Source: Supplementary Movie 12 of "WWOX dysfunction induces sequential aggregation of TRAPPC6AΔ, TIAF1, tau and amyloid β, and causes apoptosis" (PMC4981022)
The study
The authors study TPC6AΔ, a shortened isoform of the vesicle-trafficking protein TRAPPC6A, and ask how the protein WWOX and the growth factor TGF-β1 affect its location, binding and behaviour in cultured cells, using time-lapse fluorescence and FRET microscopy.

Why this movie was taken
It most likely belongs to the set in which COS7 monkey kidney fibroblasts transiently overexpress TPC6AΔ together with SDR/D3, the C-terminal part of WWOX, and are treated with TGF-β1 (5 ng/ml in the methods). One protein carries ECFP and the other EYFP for FRET. The file has no caption. The single panel is cyan, presumably the ECFP channel; the methods put ECFP on the WWOX construct, but the paper also uses ECFP-TPC6AΔ, so which protein is seen is unsure. The printed clock appears to be min:s, from 0:45 to 1170:45, about 30 min per frame over 40 frames. Scale bar 0.02 mm (20 µm). When TGF-β1 was added relative to the first frame is not stated.

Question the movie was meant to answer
During many hours with TGF-β1, do the distribution and brightness of the tagged protein and the shape of the cells change, and if so when and how?

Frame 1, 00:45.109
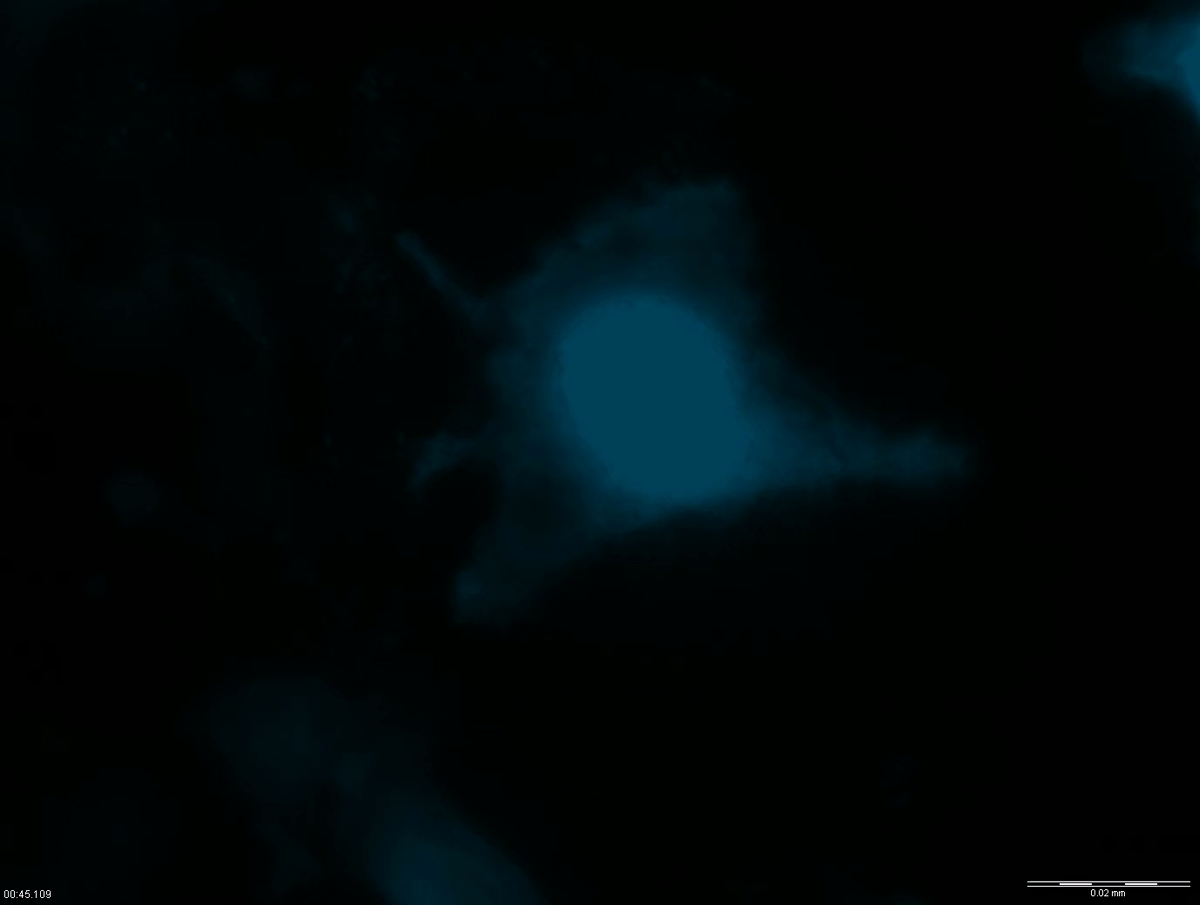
The central COS7 fibroblast is attached and spread, and it holds most of its tagged protein in and around the nucleus, with less in the cytoplasm. The signal is strongest in a smooth oval of roughly 22 by 25 µm, probably the nucleus plus the thick cytoplasm over it; the flat brightness suggests clipping, so it hides any nucleoli or other structure within. Fainter protein fills a broad lobe, a tapering arm and thinner processes, which implies a soluble pool reaching the periphery and an adherent cell held out by its cytoskeleton. Neighbours range from dim to fairly bright, as expected when transient transfection delivers uneven plasmid doses.

TRAPPC6A normally belongs to TRAPP, a complex that tethers transport vesicles to Golgi membranes. TPC6AΔ is its shortened isoform, and SDR/D3 is the C-terminal part of the tumour suppressor WWOX. In other work, TGF-β1 signals through receptor kinases and Smads, and it can also engage WWOX. The experiment asks whether prolonged TGF-β1 redistributes these partners and alters cell shape.

This single channel cannot report binding, and whether it shows SDR/D3 or TPC6AΔ is uncertain. No distinct clumps are resolved outside the bright centre. Because the time of TGF-β1 addition is unknown, this may not be an untreated baseline.

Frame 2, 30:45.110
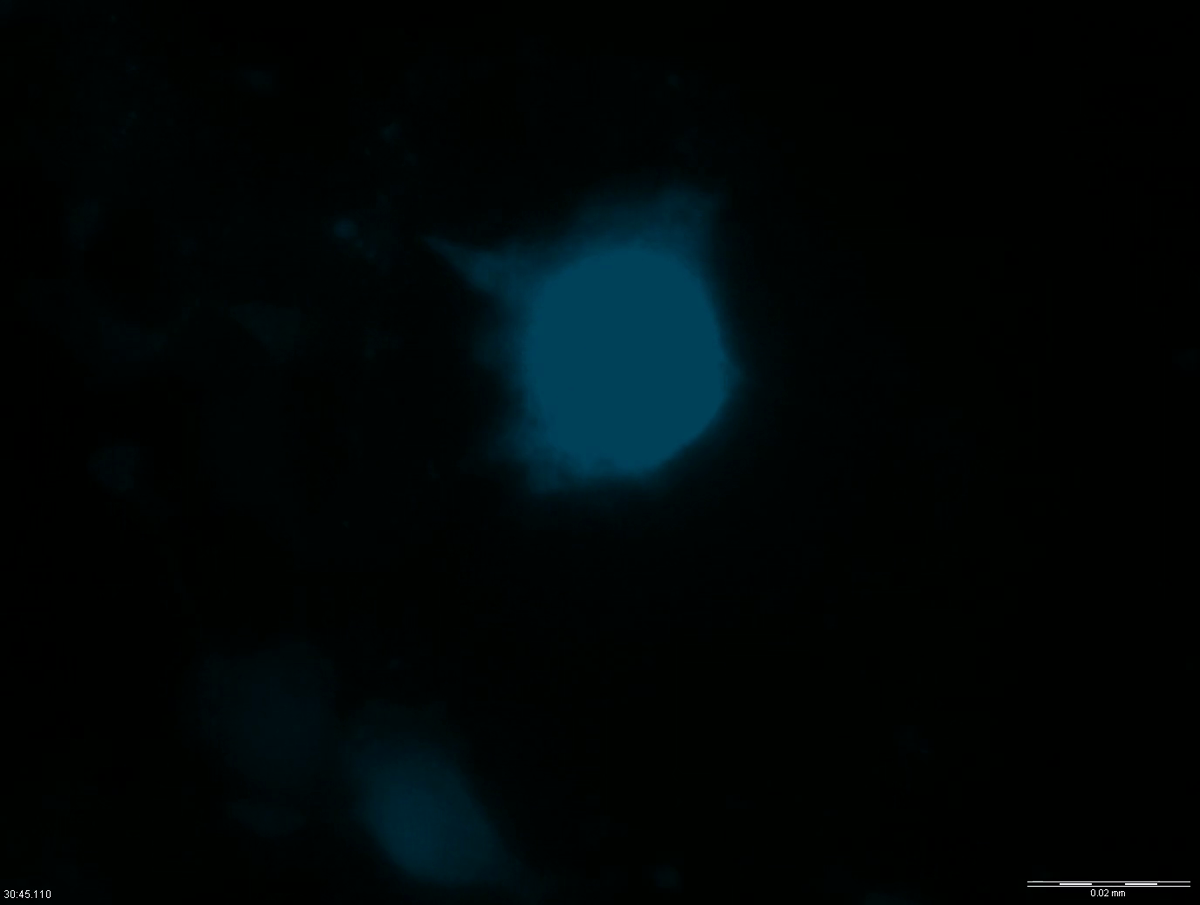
The central cell is rounding up: within 30 minutes it withdraws its long tapering arm, roughly 28 µm, and its lower lobe, gathering its cytoplasm around the nucleus. It stays partly attached, since the upper lobe is only reduced and a pointed process still tethers it on the opposite side from the lost arm. Probably actomyosin pulled the edges in as adhesions there let go.

The saturated centre grows to about 25 by 28 µm, but this needn't mean new synthesis or nuclear import, because a thicker cell stacks more tagged protein in the light path. Clipping hides where the protein sits inside.

The brighter lower neighbour also becomes more compact, and the bright cell at the upper edge has left view, which favours a shared influence. Mitotic rounding is unlikely: in Supplementary Movie 13, which shows the other tagged protein in these same cells, the nucleus is still a dark, intact oval. The shared cause could be TGF-β1-driven contractility (RhoA in other cells), light stress or a medium disturbance; transmitted light of this field (Movie 14) shows particle clumps starting to appear around the cells. Early death is possible, but no blebs or fragments are resolved. Part of the body's small displacement is probably field drift.

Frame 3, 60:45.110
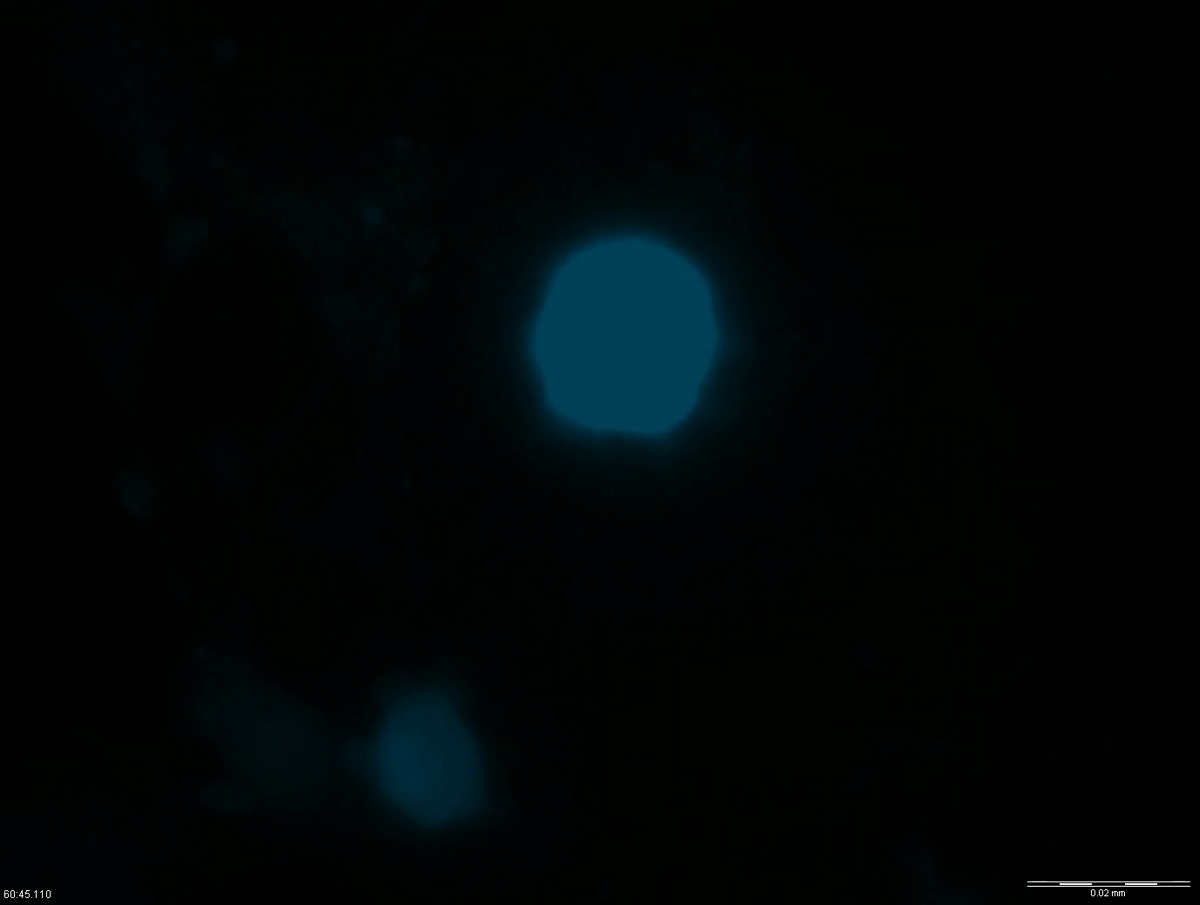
The central COS7 cell has nearly finished rounding up: the pointed tether and the remaining upper lobe are gone, leaving a compact bright body about 23 by 24 µm. Actomyosin tension probably pulled these last extensions in as their adhesions let go. Some attachment remains, since transmitted light of the same cell (Supplementary Movie 14) shows a thin, granular fringe still spread around the body.

The saturated area now takes in almost all of the visible cell, so it no longer approximates the nucleus. Its shrinkage from about 25 by 28 µm fits a cell becoming taller, but could include volume loss. The tagged protein stays confined and clipped, which argues against membrane rupture. Shallow lobes along the lower edge could be early blebs, but they are too slight to call apoptosis. Mitotic rounding is unlikely, because the other tagged protein (Movie 13) still leaves the nucleus dark, as expected when the nuclear envelope is intact.

The lower neighbour also shortens, to about 14 by 17 µm, strengthening the case for a shared cause. The very dim cell beside it still looks spread, so high expression may sensitise cells, though one cell is weak evidence.

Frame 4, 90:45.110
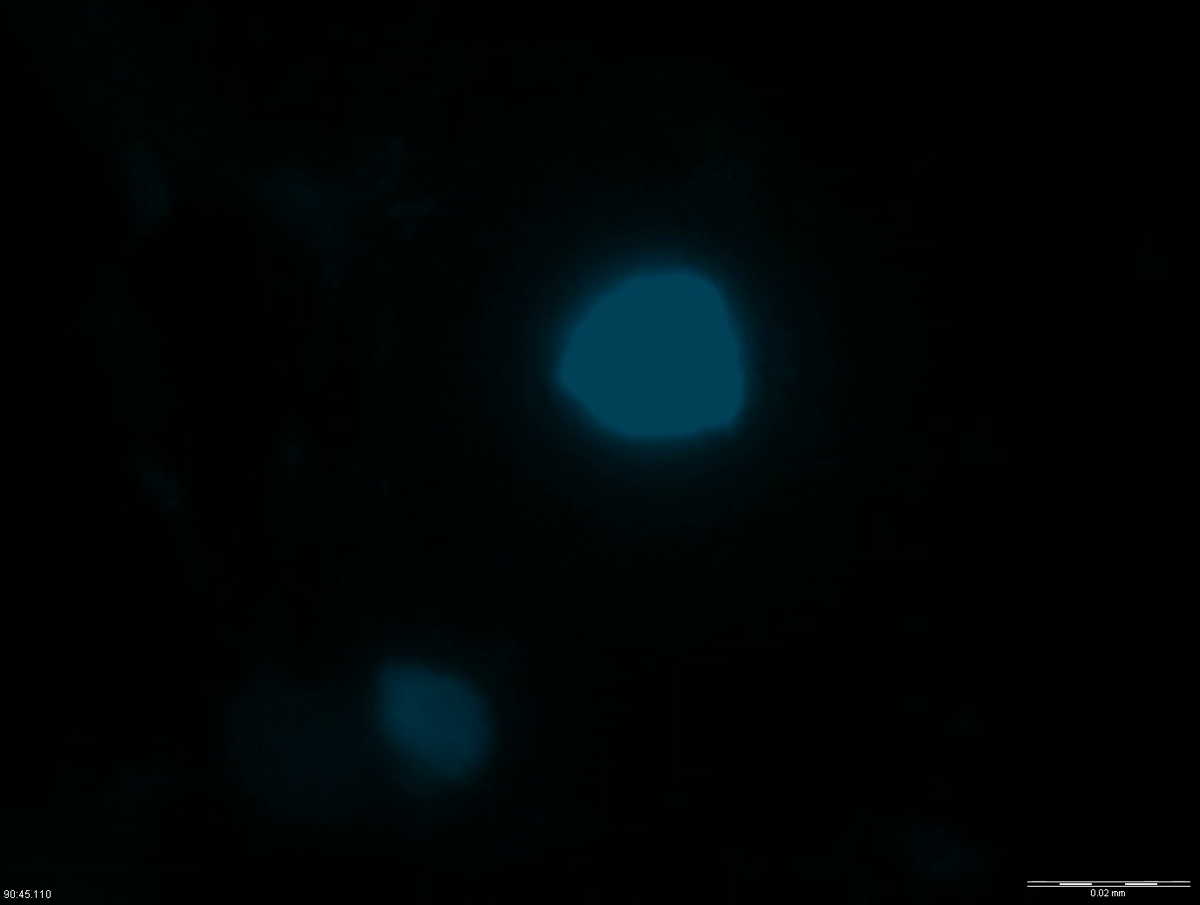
The central COS7 cell keeps pulling itself in unevenly and isn't a settled sphere: it changes from nearly round to an angular body about 23 by 21 µm. Its upper side pulls in most, while blunt corners form on two other sides. Probably its actomyosin cortex is pulling unevenly against remaining attachments, though small new protrusions would look similar.

The shallow lobes have not developed into clear blebs. Blebs can come and go within minutes, however, so 30-minute sampling could miss them. No cleavage furrow appears, and the other tagged protein still leaves a dark nucleus in this cell (Supplementary Movie 13), so mitotic rounding is unlikely.

The tagged protein remains confined and clipped, giving no sign of membrane rupture and no information on relocation inside. The smaller outline could mean lost volume, but the cell has also become taller: transmitted light (Movie 14) now shows a strongly refractile ball.

The lower neighbour also stays compact, and the two cell centres come about 5 µm closer. Field drift cannot explain that; uneven contraction or limited movement of loosely attached cells could.

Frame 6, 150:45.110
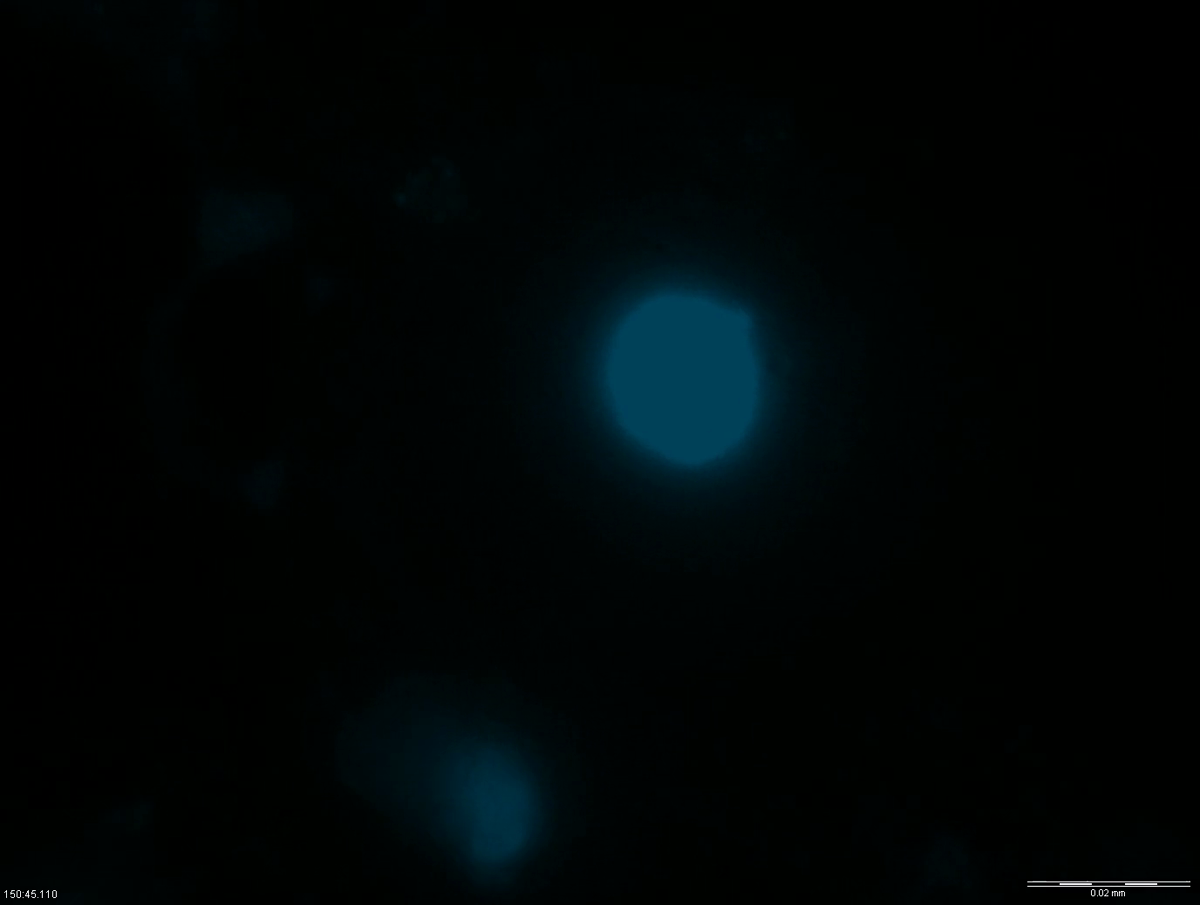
The central COS7 cell keeps contracting and becomes more compact. Its width falls from about 23 to 21 to 19 µm over the hour while its length stays near 21 to 22 µm, so its edges are still being drawn in, probably by cortical actomyosin. The blunt corners smooth out, but one small point remains on its upper side, either a last adhesion or retraction fibre, or a small protrusion. The tagged protein stays confined and clipped, so the membrane appears intact; a taller cell and lost volume both remain possible. Mitosis is unlikely after two hours without a furrow, and the other tagged protein (Supplementary Movie 13) still shows a paler nuclear area.

The lower neighbour first becomes lobed and narrower, then blurs and shifts about 12 µm from its earlier place. It has probably rounded up tall enough to leave the focal plane: transmitted light (Movie 14) shows a refractile ball sitting against the edge of the very dim cell. The two bright cells are now about 5 µm farther apart, so their earlier approach was not sustained. The very dim cell reaches its rounded neighbour but is itself still flat and spread, so weak expression still goes with delayed rounding here.

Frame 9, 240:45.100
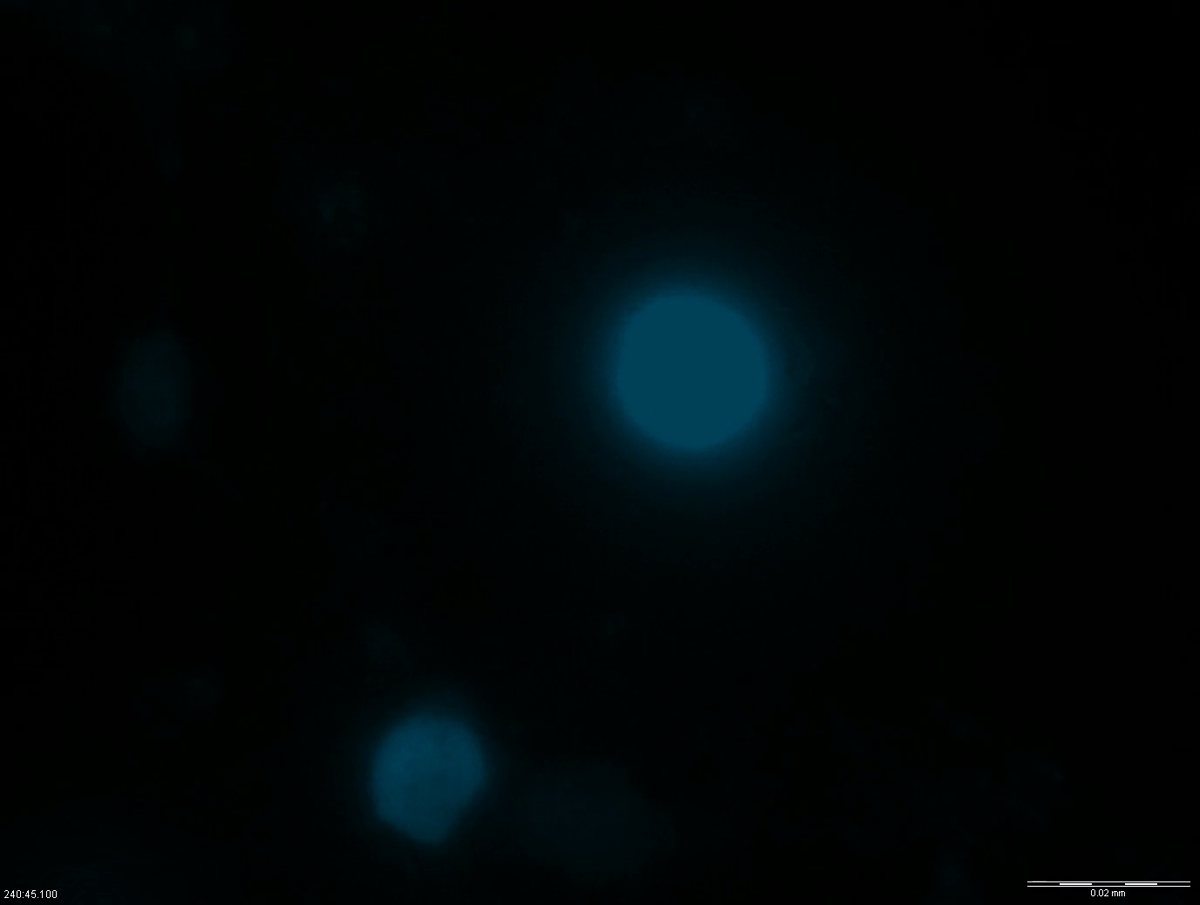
The central COS7 cell settles into a nearly symmetrical sphere, now about 19 by 20 µm. Its last point is lost early, a blunt corner on the opposite shoulder smooths out later, and its width hardly changes. Cortical tension is probably now balanced, with few adhesions left to deform the cell. The tagged protein stays confined and clipped, with no furrow or fragments, so the membrane appears intact. Clipping flatters the outline, however: the other tagged protein (Supplementary Movie 13) shows a finely scalloped margin by 240:45, possibly the start of blebbing.

The neighbours are far from static. The lower neighbour regains a sharp outline and ends as a teardrop of about 14 by 16 µm. It and the very dim cell, still flat, swap sides, perhaps by crawling around or over each other. Another dim cell travels roughly 23 µm in 90 minutes and trails thin straight processes, so it is still attached and moving at a plausible fibroblast speed. These differing directions rule out field drift alone and suggest that weaker expressers stay motile while the brightest cell stays put, though tension along the processes could also pull cells passively.

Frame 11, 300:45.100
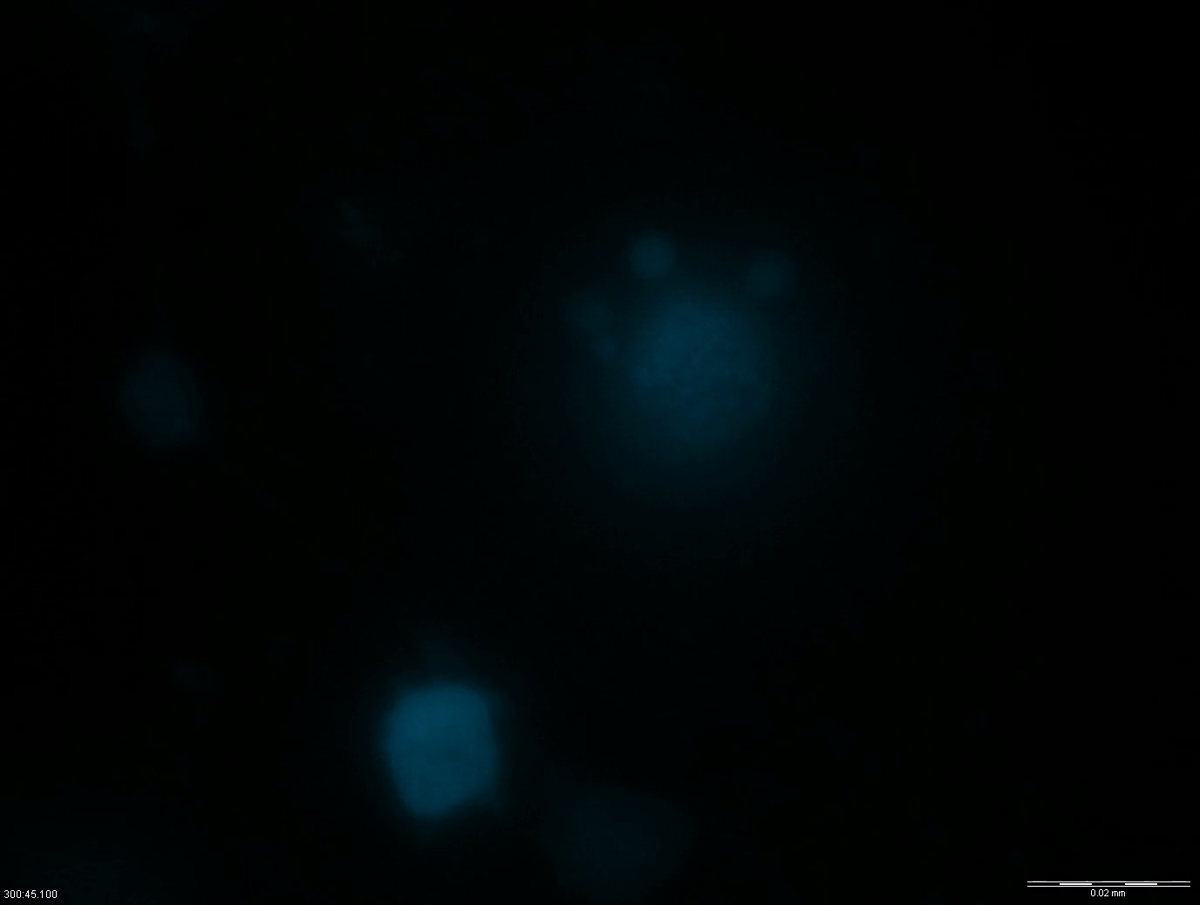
The central COS7 cell dies in this interval, first blebbing and then losing much of its tagged protein. By 270:45, lobes about 5 to 6 µm across bulge from one side of the still-clipped body, where cytoplasmic pressure probably pushed membrane out past a weakened or detached actin cortex. By 300:45 a dim, mottled body remains beside several faint round blebs. Its core drops at least a third below the clipped level, and the other tagged protein (Supplementary Movie 13), which isn't clipped here, falls by about half between 240:45 and 300:45. Neighbours keep their signal, so the loss belongs to this cell.

Most likely its membrane became permeable and soluble protein diffused away, leaving bound, aggregated or trapped protein; the blebs dimmed too, so they probably leaked or shared the emptying cytoplasm. Transmitted light (Movie 14) supports lysis, because the refractile ball becomes a flat, granular ghost. Rapid proteolysis or defocus alone would not explain that. Blebbing before leakage fits apoptosis ending in secondary necrosis, but primary lytic death is possible.

The sphere was therefore a prelude to death. The lower neighbour stays bright and becomes more angular, so leakage isn't shared; TGF-β1's role remains unproven.

